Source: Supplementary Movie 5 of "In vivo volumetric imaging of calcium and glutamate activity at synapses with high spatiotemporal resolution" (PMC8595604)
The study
The authors combine two-photon imaging with an axially elongated Bessel focus, so one 2D scan gives a projection of a volume, and use adaptive optics (AO) to correct distortions of the excitation light caused by the sample. They test this in mouse and zebrafish brains.

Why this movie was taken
It records glutamate signals at apical dendritic spines of a neuron in primary visual cortex of an awake, head-fixed wild-type mouse, through a cranial window. Sparse neurons express the membrane-tethered glutamate sensor iGluSnFR-A184S (green, brighter with more glutamate). Left: No AO; right: AO; same volume (128 × 128 × 60 µm, 60–120 µm below pia) and laser power. The mouse views gratings drifting in 12 directions (30° steps); the movie is an average of 20 trials per direction. The corner square, green or striped, probably marks the stimulus, but this is not stated. Stated volume rate is about 1.5–1.6 per second; no clock is printed, and playback timing is unsure. Scale bar 10 µm.

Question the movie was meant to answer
What fluorescence signals are seen in the apical dendrites and spines during visual stimulation, and how do the two panels compare?

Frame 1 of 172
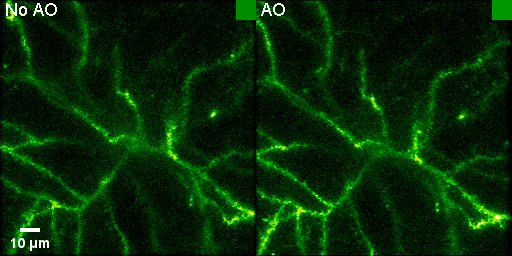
The apical dendrites of a neuron in visual cortex, probably a pyramidal cell, fan out through superficial cortex from a shared central branch region, collecting excitatory input on spines. Each spine typically receives one glutamatergic synapse. When the presynaptic axon fires, glutamate crosses the cleft and opens AMPA and NMDA receptors, and transporters on nearby astrocytes then clear it within milliseconds. iGluSnFR-A184S sits on the outside of the dendritic membrane and brightens when it binds that glutamate, so it reports input arriving rather than the neuron's own spikes. In other work, the A184S variant releases glutamate slowly, which prolongs brief signals and helps a scan of about 1.5 volumes per second catch them. Drifting gratings will test which sites receive input tuned to particular directions.

The dendrites are probably at baseline now, since the corner square is solid rather than striped. Their steady glow traces sensor-bearing membrane, and brighter stretches near branch points could reflect more membrane, overlapping depths in the projection or ambient glutamate; one frame cannot show release. The same branches appear in both panels, but with AO several thin ones are brighter and better defined, so small synaptic signals should be less diluted by surrounding fluorescence.

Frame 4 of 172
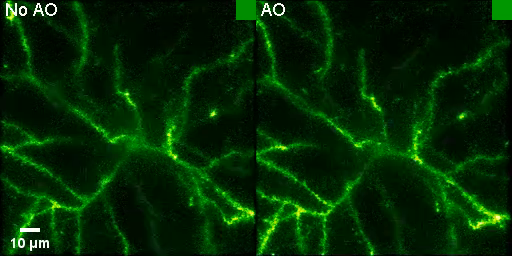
The dendrites stay at what looks like their resting state, with no branch or spine-sized spot brightening beyond frame-to-frame flicker while the corner square remains solid. The brightest places, including the stretch beside the central branch region, the convergence of the lower branches and the paired puncta next to them, keep their pattern in both panels. That steadiness makes brief glutamate release an unlikely cause and favours local differences in sensor-bearing membrane or overlapping depths, although constant ambient glutamate could still add to the glow. The darker, smoother background in this frame is probably video compression, not a drop in extracellular glutamate.

The quiet does not mean the synapses are silent. Cortical axons fire spontaneously in awake mice, but averaging 20 trials should dilute release that is not locked to the stimulus. The average therefore gives a steady baseline against which any grating-driven input can be judged.

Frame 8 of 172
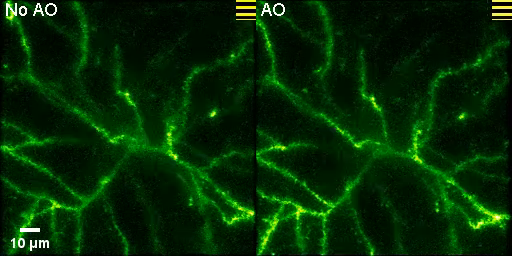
The visual cortex is now driven by a grating with horizontal bars, and glutamate reaches the dendrites in a brief burst as it starts. When the stripes appear (frame 5), sensor fluorescence averaged along the branches rises about 6–8% in both panels. It has almost returned to baseline by frame 8, when the stripes are still drifting. The rise is too small to stand out in a single grainy frame, but it spans nearly all branches at once, as expected if many presynaptic axons fire together at stimulus onset.

Other causes fit less well. Light leaking from the screen should last as long as the grating, and greater blood volume should darken the dendrites. Stimulus-locked brain movement or arousal could still contribute. In other work, A184S signals spread over about 3.6 µm in vivo, a volume holding roughly 30 synapses (PMC10250197). The shafts may therefore be reporting spillover from many nearby synapses as well as input to this neuron's own spines.

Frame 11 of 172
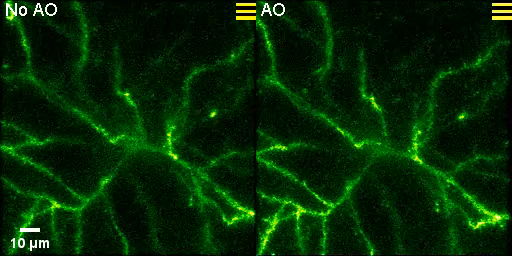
The dendrites are back at baseline, or slightly below it, while the stripes keep drifting, so the glutamate signal marked the grating's arrival and not its continued presence. The branches hold their resting pattern in both panels, and the glow between them has subsided as well. The grain that comes and goes there from frame to frame is a compression effect, not glutamate spreading.

Such a short response could mean that the presynaptic axons fire mainly at onset, that their release depresses quickly, or that inhibition soon damps the local network. In awake naive mice, calcium imaging found that layer 2/3 cell activity did not adapt to a sustained grating and even increased (PMC5298877), so general adaptation is not an obvious explanation. Inputs to apical dendrites may differ; feedback or arousal-related axons could favour sudden change. In other work, neighbouring spines on one V1 dendrite often prefer different directions, so a few matched spines could still be active within the flicker.

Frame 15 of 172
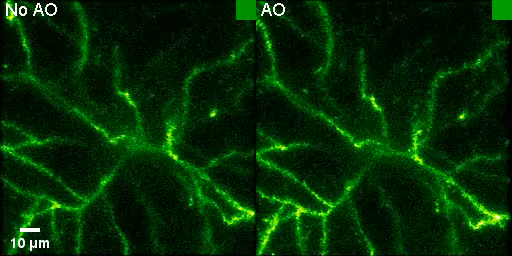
The first grating ends in this frame, and the dendrites brighten again as the stripes give way to the solid square. The rise, averaged along the branches, is about 3% without AO and 5% with AO, smaller overall than the burst at onset. It is probably a glutamate off-response: some visual neurons fire when a pattern disappears, and their axons would release glutamate onto the same dendrites. A movement or arousal change at the switch could add to it.

The branches did not have to fall first, because their onset signal had already decayed while the stripes were on. The steady bright spots were therefore not held up by continuing stimulus-driven release.

The pause needs care. Directions were shown in pseudorandom order but are displayed sorted by angle, so this pause may come from the trials of the next direction. If so, the brightening pools the ends of various gratings and says little about this one in particular.

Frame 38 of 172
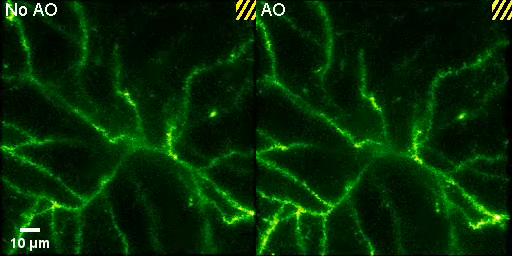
The dendrites have now passed through a second grating and into a third, each tilted about 30° further, and each onset brought another brief glutamate rise. Averaged along the branches and over the first two volumes, it is about 4–5% in both panels for the second grating, and about 3% without AO and 6% with AO for the third. The signal fades within a few volumes each time, so by this frame the branches are again at rest with stripes still drifting. The darker, smoother background is the compression effect seen earlier.

The repetition makes a chance flicker very unlikely. It also shows that this input is not restricted to one orientation, since three in a row have recruited it across the arbor. Broad axonal drive at stimulus onset fits better than a few sharply tuned synapses, although tuned spines could be hidden beneath it. At this depth, apical dendrites are also known to receive feedback from higher cortical areas and thalamus, which could help deliver such a broad signal.

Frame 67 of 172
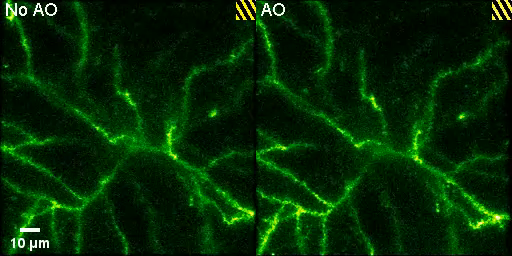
The dendrites have now received a vertical grating, a pause and the start of a fifth grating tilted the opposite way, with a brief glutamate rise at both onsets. The vertical grating lifts branch fluorescence by about 5% without AO and 3.5% with AO; the fifth lifts it by about 4% and 5%. By this frame the signal is falling back while the stripes drift on.

All five orientations begun so far have evoked the response, and neither panel consistently ranks one above another, so the shared signal looks poorly tuned. That suits pooled input from many axons with different preferences. The neuron's own spikes are a less likely source: a back-propagating spike can raise calcium along a dendrite, but iGluSnFR responds to glutamate outside the membrane. Branch-wide brightening therefore implies release at many places, or glutamate spilling beyond the synapses. With AO, a small bump midway along one lower-left branch, possibly a spine, persists through grating and pause.

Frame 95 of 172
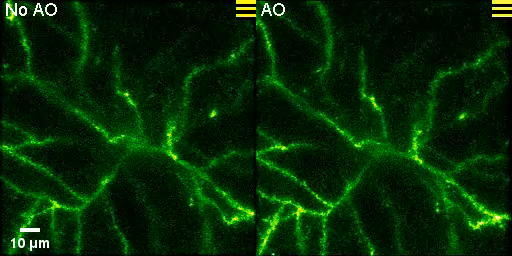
The dendrites have now met all six grating orientations, and both onsets in this stretch brought the brief glutamate rise. The sixth grating raised the branches by about 7% in both panels. After a pause the horizontal bars return, drifting opposite to the first grating, and raise them by about 6% without AO and 3% with AO. By this frame the signal has decayed almost to baseline.

The horizontal bars drive these dendrites whichever way they move, so the shared input is not strictly direction selective. In other work, many V1 neurons respond much more to one direction than to its opposite; pooling axons with different preferences would blur such tuning. The panels differ in size of response to the same grating, so differences of a few percent should not be read as preference.

The resting glow is similar from one pause to the next. This cannot test whether glutamate accumulates between stimuli, because the gratings were shown in pseudorandom order and sorted afterwards.

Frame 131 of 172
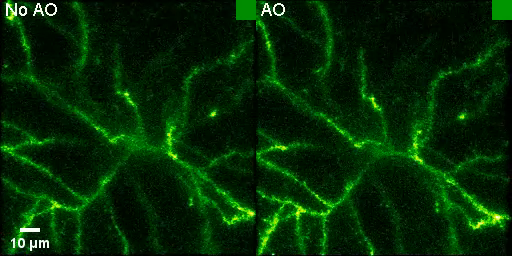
The dendrites have now passed through the eighth and ninth gratings and returned to a pause, with a brief glutamate rise of about 4–5% at each onset in both panels. The ninth is a steep oblique with the third grating's orientation, drifting the opposite way. Both signals faded while the stripes were still moving, leaving the lower-left branches, their junction and the stretch beside the central branch region in their resting pattern.

Both branches and the dim tissue between them brighten by a similar fraction. Part of this may be blurred light from sensor outside the sharply defined branches, since the Bessel focus adds all 60 µm of depth into one image. Shared brightening at onset therefore shows broad glutamate release but hides which spines received it. A184S also binds glutamate tightly and its signal spreads beyond single synapses, which would blur spine differences further. AO defines many thin branches better and should reduce sideways mixing, but it cannot separate depths.

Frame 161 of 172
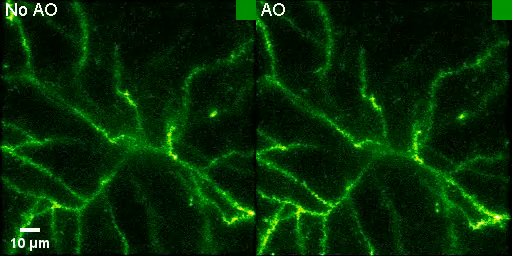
The dendrites are resting after the eleventh grating, with one of the 12 directions left. The tenth and eleventh gratings each evoked a brief glutamate rise at onset. The eleventh is especially strong with AO: branches brighten by about 8% on average and the lower-left ones by almost 10%, against about 6% without AO. The change spans shafts and junctions together and fades while the stripes are still drifting, the same course as the earlier onset responses.

That spread does not argue against release. Nearly synchronous input at many synapses, with glutamate and sensor signal extending beyond each cleft, would light shafts and spines together. A shift in brain position would more likely brighten some branches and dim others, whereas almost the whole arbor rises.

The resting glow is similar in all pauses, but this does not rule out bleaching: trials were pseudorandom, so each displayed direction averages early and late trials. AO sharpens the thickening above the lower-left junction and the texture of nearby branches.

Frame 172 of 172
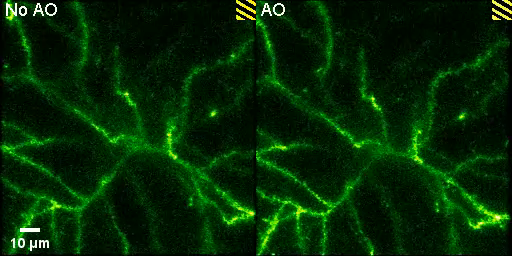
The dendrites are now late in the twelfth and last direction, and the glutamate rise at its onset, about 3% without AO and 6% with AO, has already faded. Every one of the 12 directions has therefore evoked the same kind of response: a burst of input across the arbor when the grating appears, little or nothing while it drifts. Averaged over the directions, structures low in the field respond mostly in the first striped volume and those high in the field mostly in the second. The image is probably scanned from top to bottom, so this order reflects when each branch was sampled, not a wave of glutamate.

No spine-sized site shows a direction preference that both panels reproduce. In other work, A184S has revealed direction-tuned responses at single V1 spines (PMC10250197), so tuned input may be present here but masked by the shared signal and trial averaging. AO makes thin branches and spine-like bumps clearer and the onset rise modestly larger in the lower-left branches.

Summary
The apical dendrites receive excitatory input mainly on spines, where presynaptic axons release glutamate that astrocytes then clear. iGluSnFR-A184S on the dendritic membrane reports that glutamate rather than the neuron's spikes. Each of the 12 gratings evoked a brief rise across nearly the whole arbor. Averaged along the branches over the first two volumes, it was about 5% (roughly 3–8% from grating to grating), in both panels, and it was gone by about the fourth volume although the stripes kept drifting. A smaller rise, averaging 1–2% and largest at frame 15, followed the return to a pause and probably is an off-response. Onsets fall at frames 5, 20, 34, 49, 63, 77, 92, 106, 121, 135, 149 and 164; gratings 7–12 repeat orientations 1–6 with opposite drift.

Every sixth frame or so is a repeat, leaving about 143 distinct volumes: roughly 90–95 seconds at the stated rate, with about 5 seconds of grating and 2.5 of pause per direction. The directions were shown in pseudorandom order and sorted afterwards. The dim stretch at frames 29–43 in the kymograph coincides exactly with one pause and the grating after it. It is probably the border of a separately averaged segment, not glutamate loss.

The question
The movie shows two signals. The steady glow of shafts, branch junctions and spine-like bumps traces sensor-bearing membrane. On top of it, a short glutamate signal marks the start of every grating; it is small enough to miss by eye in single frames. Screen light should have persisted with the stripes, added blood should have darkened the branches, and no lateral movement is seen. Arousal or residual depth movement could still contribute. A companion movie of basal dendrites shows the same onset response. No direction preference of the arbor or of a spine-sized site is reproduced in both panels, so single-spine tuning is not shown here.

The same branches appear in both panels. AO makes many thin ones sharper and brighter, especially at lower left, where the onset rise also grows from about 4.5% to 6.5%. Over the whole arbor the gain is slight (about 4.9% to 5.3%), and the display clips the brightest places, so these are not calibrated response sizes.

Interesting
First, the response is transient, whereas calcium activity of layer 2/3 cells in awake naive mice was reported not to adapt to sustained gratings (PMC5298877). The axons contacting these dendrites might signal mainly change, or their release might depress; confidence is low. Faster imaging of single axons and spines during long gratings would separate these.

Second, an isolated bright punctum persists in both panels without an obvious parent branch, and its core barely rises at onset (about 1%, within or near its noise) while similarly bright dendrite rises 4–5%. It may be autofluorescent material or sensor trapped inside a cell, with moderate confidence; a branch seen end-on should have responded. Spectral imaging or a high-resolution stack could decide. The bright stretch beside the central branch region does respond, which fits extra or overlapping sensor-bearing membrane.

Third, small puncta beside the lower-right dendrite rise about 8% with AO, more than most shafts, but not clearly without AO. They could be spines on hidden necks or swellings of a separate thin process, with low confidence. Tracing them in depth and comparing single-trial signals with the adjacent shaft would test for independent input.

